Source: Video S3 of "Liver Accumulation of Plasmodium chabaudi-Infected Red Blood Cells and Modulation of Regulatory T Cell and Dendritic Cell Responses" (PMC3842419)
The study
The authors use intravital spinning disk confocal microscopy of the exposed liver lobe in anaesthetised mice to study red blood cells infected with the rodent malaria parasite Plasmodium chabaudi chabaudi AS (iRBCs), and immune cells, in the liver.

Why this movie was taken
Other movies show mice infected for 7 or 21 days. Here a non-infected B10.PL mouse ("Control + fresh iRBCs") was injected with freshly isolated, synchronized mature-stage iRBCs. The parasites express mCherry (red). FITC-Dextran, injected intravenously, shows the blood vessels (green). Single panel. The printed clock runs from 0.00 to 29.05 min over 84 frames (about 21 s per frame, calculated). The caption says imaging began immediately after injection; the methods say more than 3 min after. Grid squares are 20×20 µm; the axes run to about 360 µm. Methods give a 20X objective and z-stacks of 7 to 10 planes, 2 µm apart; how they are displayed here is not stated.

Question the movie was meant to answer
How do mature iRBCs behave in the liver blood vessels of a mouse with no previous infection?

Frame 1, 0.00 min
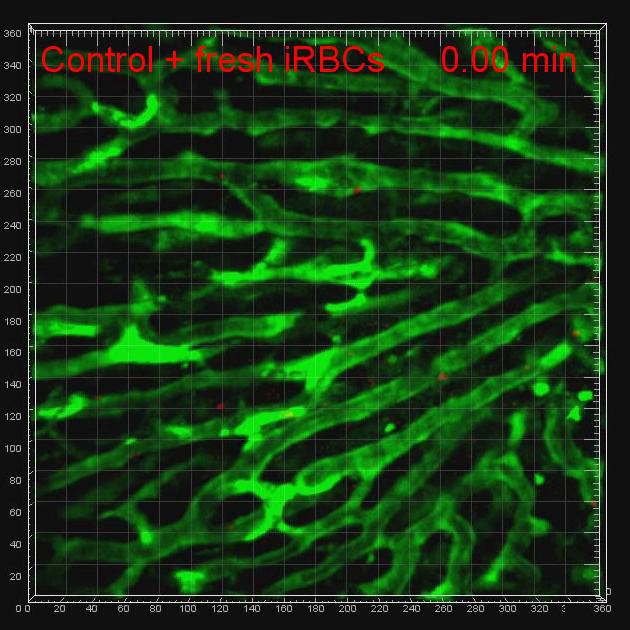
The liver of this uninfected mouse is carrying blood through its sinusoids, the narrow, fenestrated capillaries that run between plates of hepatocytes. FITC-Dextran fills the plasma and outlines a connected network of nearly parallel channels, and the unlabelled strips between them are the hepatocyte plates. Normally red cells squeeze through in single file or a few abreast, slowly enough to touch the endothelium and the resident macrophages, the Kupffer cells, which sit in the lumen and clear damaged or parasitized cells.

The much brighter, branched bodies within the sinusoids, tens of micrometres long, are probably Kupffer cells that have already taken up dextran. Their shape and position fit, but no macrophage marker is shown, and pockets of stagnant plasma could look similar.

The experiment adds mature P. chabaudi iRBCs to a liver with no prior infection and asks whether they pass through, stick to the vessel wall or are captured. Only a few mCherry spots, each a few micrometres wide, are scattered through the field, so few parasites are present or resolved so far. Most lie in or beside sinusoids, and one overlaps a bright, branched body. A single frame cannot separate passing iRBCs from arrested ones, or contact from uptake.

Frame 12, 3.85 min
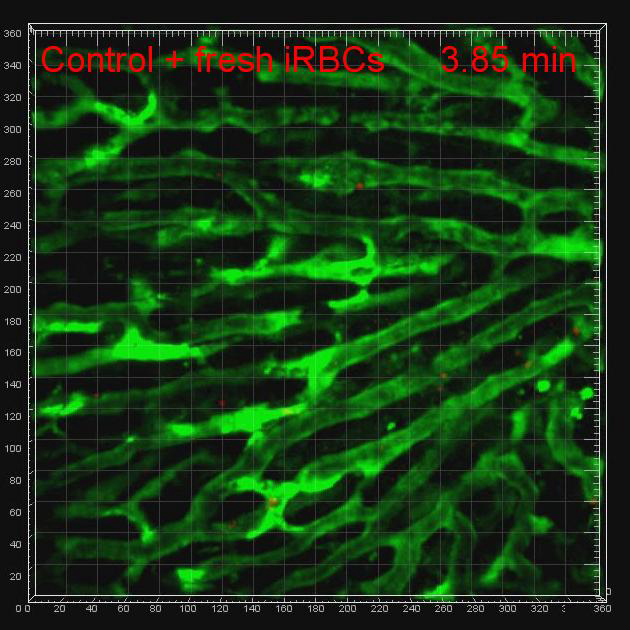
An iRBC has probably just been caught by a presumed Kupffer cell. Its mCherry spot is absent at 1.75 min and appears at the edge of the large, branched dextran-bright body in the lower part of the lobe at 2.10 min. It settles about 3 µm further onto that body and is still there at 3.85 min. Blood would carry a free cell away between frames, so something is holding it, and binding by macrophage receptors is a likely cause. From about 3.15 min the dextran signal at the spot drops to roughly two-thirds of that around it. This fits an intact, plasma-excluding red cell pressed against or into the macrophage, but it cannot separate attachment from engulfment. By contrast, another spot lies in the plasma of a sinusoid near the edge of the field only at 2.45 min, as expected of an iRBC passing through.

Several fainter spots have stayed in place since the start, one of them on an elongated central presumed Kupffer cell. They could be iRBCs that arrested earlier or autofluorescent granules.

Sinusoidal perfusion is uneven: one plasma-bright stretch turns dim and mottled, probably as red cells displace plasma, while another brightens, fades and brightens again. Such segments are better read as plasma pockets than as Kupffer cells, whereas the branched bodies keep their shape, which supports the cell interpretation.

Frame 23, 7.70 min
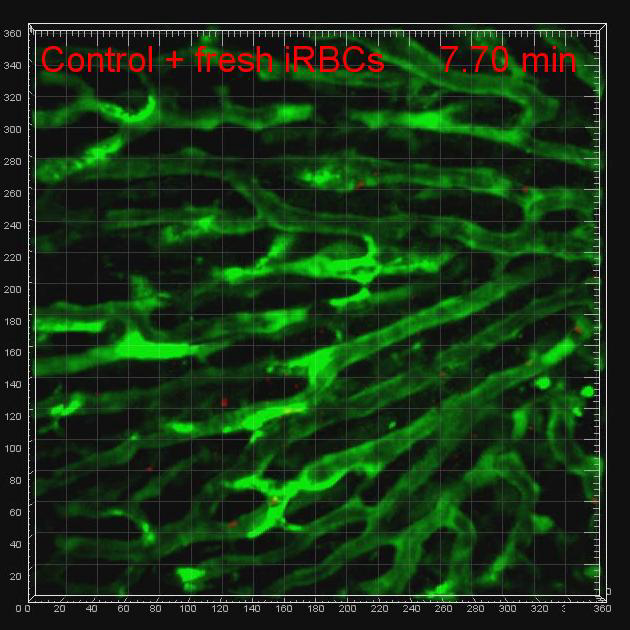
A second iRBC has probably stopped, this time where sinusoids join. Its mCherry spot is absent from this junction at 5.60 min, appears at 5.95 min and holds its place against the outer wall of the channel through 7.70 min, though fainter. No branched, dextran-bright body lies there, so adhesion to endothelium, slow local flow or an unlabelled macrophage could each be holding it. Mature P. chabaudi iRBCs are known to sequester in the liver, and mice lacking the endothelial adhesion molecule ICAM-1 accumulate fewer parasites there after the peak of infection (PMC5415785), but this view cannot identify the tether.

The iRBC on the lower presumed Kupffer cell remains in place, now more than five minutes on, which strengthens the case for firm capture. The gap it made in the dextran has closed since about 6.65 min while weaker mCherry persists. The macrophage could be wrapping over the cell, or the cell could have tilted or left the focal plane; a few minutes is short for digestion.

Perfusion still fluctuates: the plasma-bright stretch near the edge of the network is gone by 4.55 min, while bright pockets form in an upper sinusoid by 7.70 min, as expected of plasma and red cells alternating. Most iRBCs seen remain few and stationary, without accumulating en masse.

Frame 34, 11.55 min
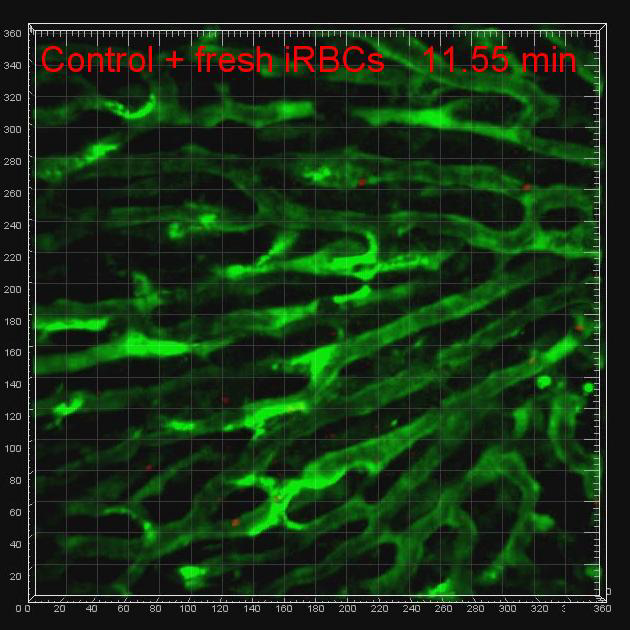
The iRBC at the sinusoid junction is still held, now more than five minutes after it appeared, so this is a lasting arrest rather than a brief pause. Its mCherry signal brightens and dims without the cell leaving, so the earlier fading probably reflected focus or cell tilt. In a connected sinusoid nearby, plasma fills a stretch at 10.85 min, is gone 21 s later and partly returns at 11.55 min. Plasma is therefore still exchanging close by, which makes stagnation a less likely cause and adhesion more likely, although flow at the iRBC itself is not measured.

The elongated central presumed Kupffer cell now carries two mCherry spots instead of one. The second becomes distinct from about 8.05 min, roughly 6 µm from the first, and both recur through 10.50 min. A second iRBC may have been caught beside the first, or one elongated piece of parasite material may be separating or turning within or on the macrophage; this view cannot tell them apart.

Another iRBC-like spot stays beside a granular, dextran-bright body in the same upper sinusoid as the junction iRBC. The iRBC on the lower presumed Kupffer cell remains only as a weak signal; that fits continued retention, but it does not show digestion. Retention remains sparse in this uninfected liver.

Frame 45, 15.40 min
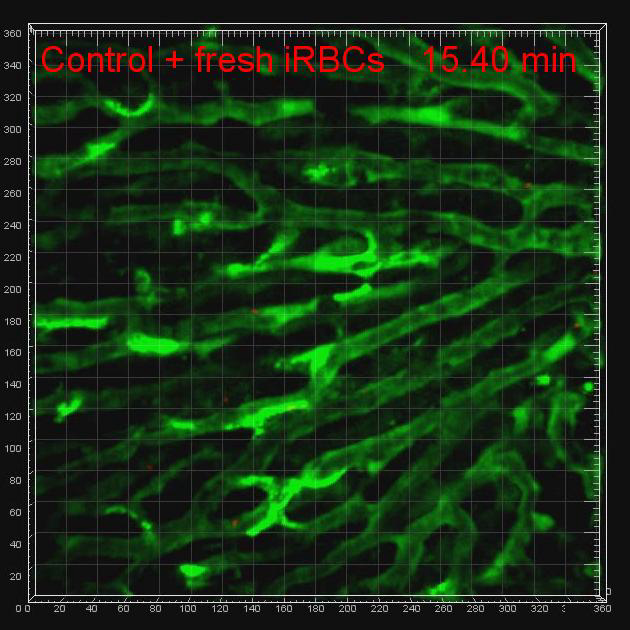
The liver is still holding a few parasites without accumulating many more. The iRBC at the sinusoid junction has now stayed more than nine minutes. The iRBC-like spot beside the granular body, in the same upper sinusoid, is seen at 15.05 min and faint at 15.40 min. Held spots, including this one, have dimmed for single frames before, so this is no evidence of release. On the elongated central presumed Kupffer cell both mCherry spots are clear at 14.35 min, but the second is weak afterwards. The signal on the lower presumed Kupffer cell is strong again at 14.35 min and not clear at 15.40 min; such flicker does not demonstrate digestion.

An mCherry body overlaps bright plasma beside the large upper presumed Kupffer cell only at 14.35 min. It was probably an iRBC passing along that channel, which touched the macrophage briefly if at all. A new mCherry spot lies in a central sinusoid, at the tip of a dextran-bright body, only at 15.40 min, so passage and arrest cannot yet be separated.

Plasma fills the space beside the upper presumed Kupffer cell at 13.30 min and clears by 14.00 min, while the cell's core and curved arm persist, as expected of a fixed macrophage bathed by changing flow. A large, tapering bright body on the far side of the network instead shortens from about 60 to 40 µm. Much of it was therefore probably pooled plasma that drained, so not every bright body is a macrophage.

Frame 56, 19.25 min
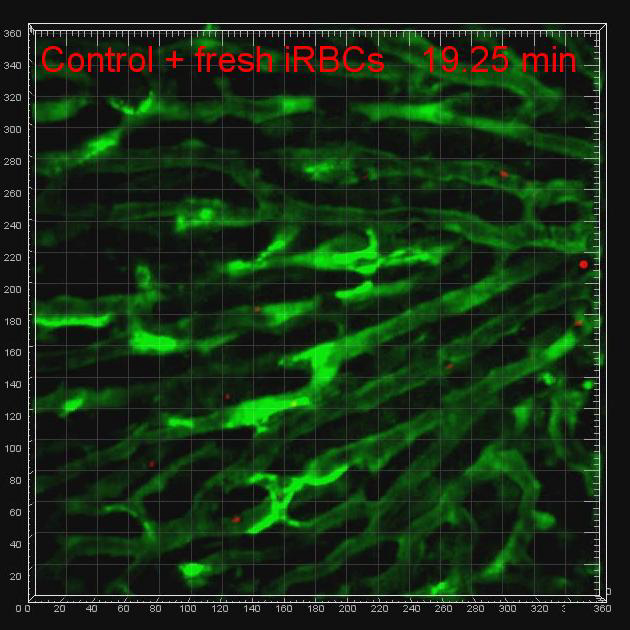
The liver is retaining a few more parasites, still singly. The mCherry spot that appeared in the central sinusoid at 15.40 min has stayed at the tip of the dextran-bright body for nearly four minutes, so it is an arrest, perhaps through macrophage contact. In the sinusoid leading to the junction, a second mCherry spot has also stopped, about 15 µm from the long-held iRBC. Both are visible at 18.55 min, so the new one did not simply slide from the junction. At 19.25 min the older one is faint, which is more likely a focus change than detachment because held spots have dimmed and returned before. Weak mCherry recurs on the lower presumed Kupffer cell at 17.50 min, so at least some parasite material is still held there. Small spots along the lower sinusoids, present since the start, also keep their places.

A round, strongly mCherry-positive body about the size of a red cell lies near the field edge only at 19.25 min. It overlies a dark strip rather than a dextran-filled channel, so passage through a sinusoid is not shown; it could be an iRBC in an unfilled vessel or free material above the tissue.

Plasma widens the bright signal around two central presumed Kupffer cells together at 17.50 min, recedes by 17.85 min and returns at 19.25 min. They probably share a connected, intermittently perfused channel; this is not macrophage swelling.

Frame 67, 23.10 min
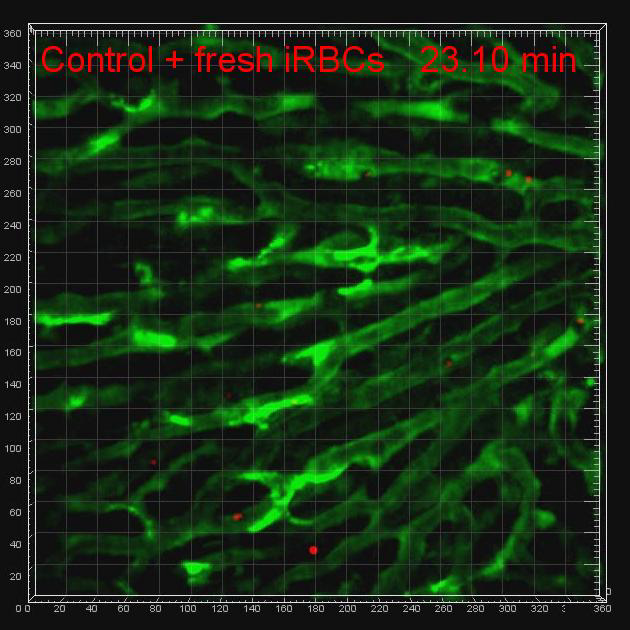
The liver is holding two iRBCs firmly at the upper sinusoid junction. The older one, faint at 19.25 min, is clear at its original position again by 19.60 min, and both are still about 15 µm apart at 23.10 min. It has therefore probably been held for about 17 minutes. Both sit along the same outer wall of the channel, as expected of cells tethered to its lining. The iRBC in the central sinusoid is also still in place, nearly eight minutes after it arrived, and the weak spot beside the granular body recurs.

Plasma brightens and fades right beside the pair, then fills the sinusoid leading to them by 23.10 min. The channel is still exchanging plasma, so adhesion to endothelium or an unlabelled macrophage explains the arrest better than complete stasis.

The round, strongly mCherry-positive body near the field edge was gone by 19.60 min. Two more like it appear for one frame each: one beside a dim upper sinusoid at 22.75 min, and one in the dark strip next to a lower sinusoid at 23.10 min, whose fate is open. They could be iRBCs carried through, but none lies clearly in a dextran-filled lumen, so the route is unknown. Lasting retention remains selective and sparse.

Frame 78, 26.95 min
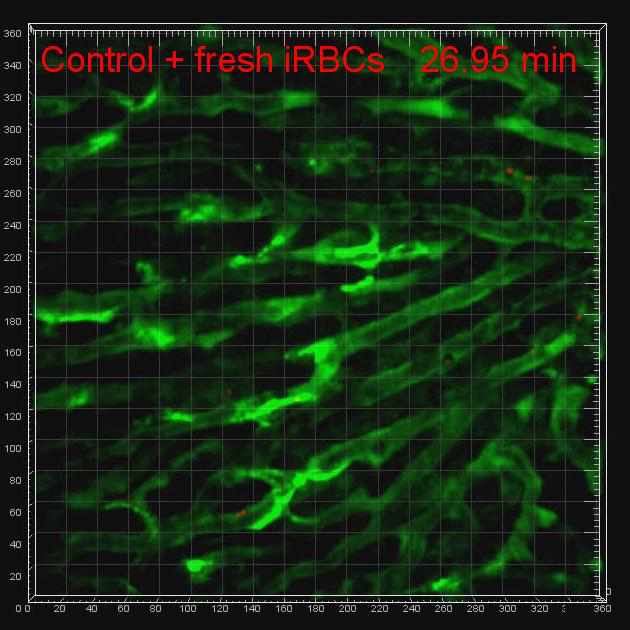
The liver keeps the pair at the upper sinusoid junction even as the blood around them changes. Plasma in the sinusoid leading to the pair thins and turns mottled by about 24.5 min, brightens again near 25.5 min and thins once more by 26.60 min, probably as red cells and plasma alternate. Both iRBCs keep their positions, now about 21 and more than 8 minutes after they were first seen. This further favours a tether over trapping in stagnant plasma. The central-sinusoid iRBC is fainter but recurs in place, more than 11 minutes after it arrived.

Another fixed spot, in a lower sinusoid, sits at a small gap in the dextran at 26.95 min, as expected if an intact red cell excludes plasma. It has kept its place since the start, so this may be one of the first iRBCs to arrest.

The bright, round body near the lower sinusoid is gone by 23.45 min, and a similar one appears at the image edge only at 25.55 min. Most fixed spots are dimmer than these round bodies but about as wide. Since the round bodies lie outside the filled sinusoids, they may be passing iRBCs in unfilled vessels or material outside the circulation. The branched presumed Kupffer cells mostly keep their shapes, and no new capture is clear.

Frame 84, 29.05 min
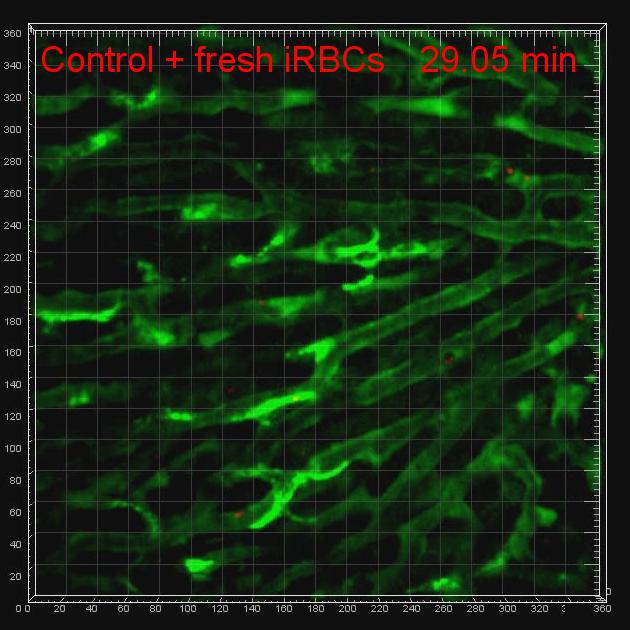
The liver ends the movie still holding a few iRBCs singly or in a pair, without mass accumulation. Both members of the upper junction pair are in place, the older now about 23 minutes after it appeared, while plasma brightens again around them. Their persistence as the surrounding blood changes continues to favour a tether.

The weak mCherry spot beside the dextran-bright body in the central sinusoid is still there at 29.05 min, nearly 14 minutes after it arrived. This is a lasting arrest, perhaps through macrophage contact, although its fading signal could mean partial loss of focus or of parasite material. The lower-sinusoid spot keeps its small dextran gap, supporting an intact, plasma-excluding red cell.

Plasma swells around the elongated central presumed Kupffer cell at 27.30 min, then drains from it and its connecting channel by 28.35 min. The cell's core and the mCherry overlap it has carried since the start remain. This is the longest-lasting macrophage contact or uptake suggested here, but the view cannot separate the two, and a fixed autofluorescent inclusion would look similar.

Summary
Sinusoids carry plasma and red cells between hepatocyte plates, where endothelium and resident macrophages can catch passing iRBCs. FITC-Dextran outlines these channels and probably loads Kupffer cells, the branched bodies that mostly keep their places for 29 min, although no macrophage marker confirms them. One large tapering body shrank from about 60 to 20 µm, so it was probably mostly pooled plasma. Several small mCherry spots are already fixed at 0.00 min and remain at 29.05 min, travelling with the vessels as the lobe drifts about 10 µm; one lies on an elongated central presumed Kupffer cell and was joined by a second between about 8 and 14 min. An iRBC stopped on the lower presumed Kupffer cell at 2.10 min, made a gap in its dextran until about 6.3 min, weakened, and flickered in place until about 19 min. Another settled at the upper sinusoid junction at 5.95 min, and a second settled about 15 µm away by 18.55 min; both remain at the end. A further iRBC arrested in a central sinusoid at 15.40 min and also remains. Likely passing cells lay in plasma at 2.45 and 14.35 min. Bright, round bodies appeared for one frame each at 19.25, 22.75, 23.10 and 25.55 min. Plasma filling fluctuated throughout while the overall dextran signal fell by about a third, but parasites never accumulated in large numbers.

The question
Partly answered. In this uninfected liver, mature iRBCs are sparse: some are held singly or as a pair, while others probably pass within one frame interval. The junction iRBCs (5.95 to 29.05 min, and 18.55 to 29.05 min) and the central one (15.40 to 29.05 min) are the clearest arrests, with dim frames that look like focus changes. The single-frame cells within plasma at 2.45 and 14.35 min are the best evidence for passage; the later round bodies are weaker evidence because they do not lie in filled vessels. Contact with presumed Kupffer cells is suggested on the lower body and, throughout, on the elongated central one, but engulfment is not shown. At 21 s per frame, flow and rolling cannot be followed. Without endothelial or macrophage markers the tether is unknown. The study's day 7 movie shows far more mCherry signal, but parasite load differs too, so whether previous infection changes adhesion itself cannot be judged from that contrast.

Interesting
1. Four bright, round bodies, each about as wide as the held spots, appear for one frame only. Two lie over dark strips, one beside a dim sinusoid and one at the image edge. They could be iRBCs in vessels without dextran, cells above the imaged tissue or free fluorescent material. Confidence is low. Imaging before injection, a red-cell membrane dye, a nuclear dye and faster stacks would separate these.

2. A second iRBC stopped about 15 µm from the first, along the same wall of a channel where plasma still exchanged. The site could be locally adhesive, slow-flowing or lined by an unlabelled macrophage, or the pairing could be chance. I am fairly sure of the retention, but not of the cause. ICAM-1 is one candidate, since mice without it accumulate fewer P. chabaudi in the liver after the peak of infection (PMC5415785). Faster imaging with endothelial and F4/80 labels, adhesion-blocking antibodies and many more fields would test it.

3. Some persistent mCherry spots lie in the dark strips between sinusoids, including one present from 0.00 min that grows fainter by 29.05 min. They could be autofluorescent granules in hepatocytes, parasite material outside the lumen, or cells in poorly filled vessels. Autofluorescence seems likeliest, with low confidence. Spectral imaging, an uninjected control and three-dimensional endothelial labelling would distinguish them.

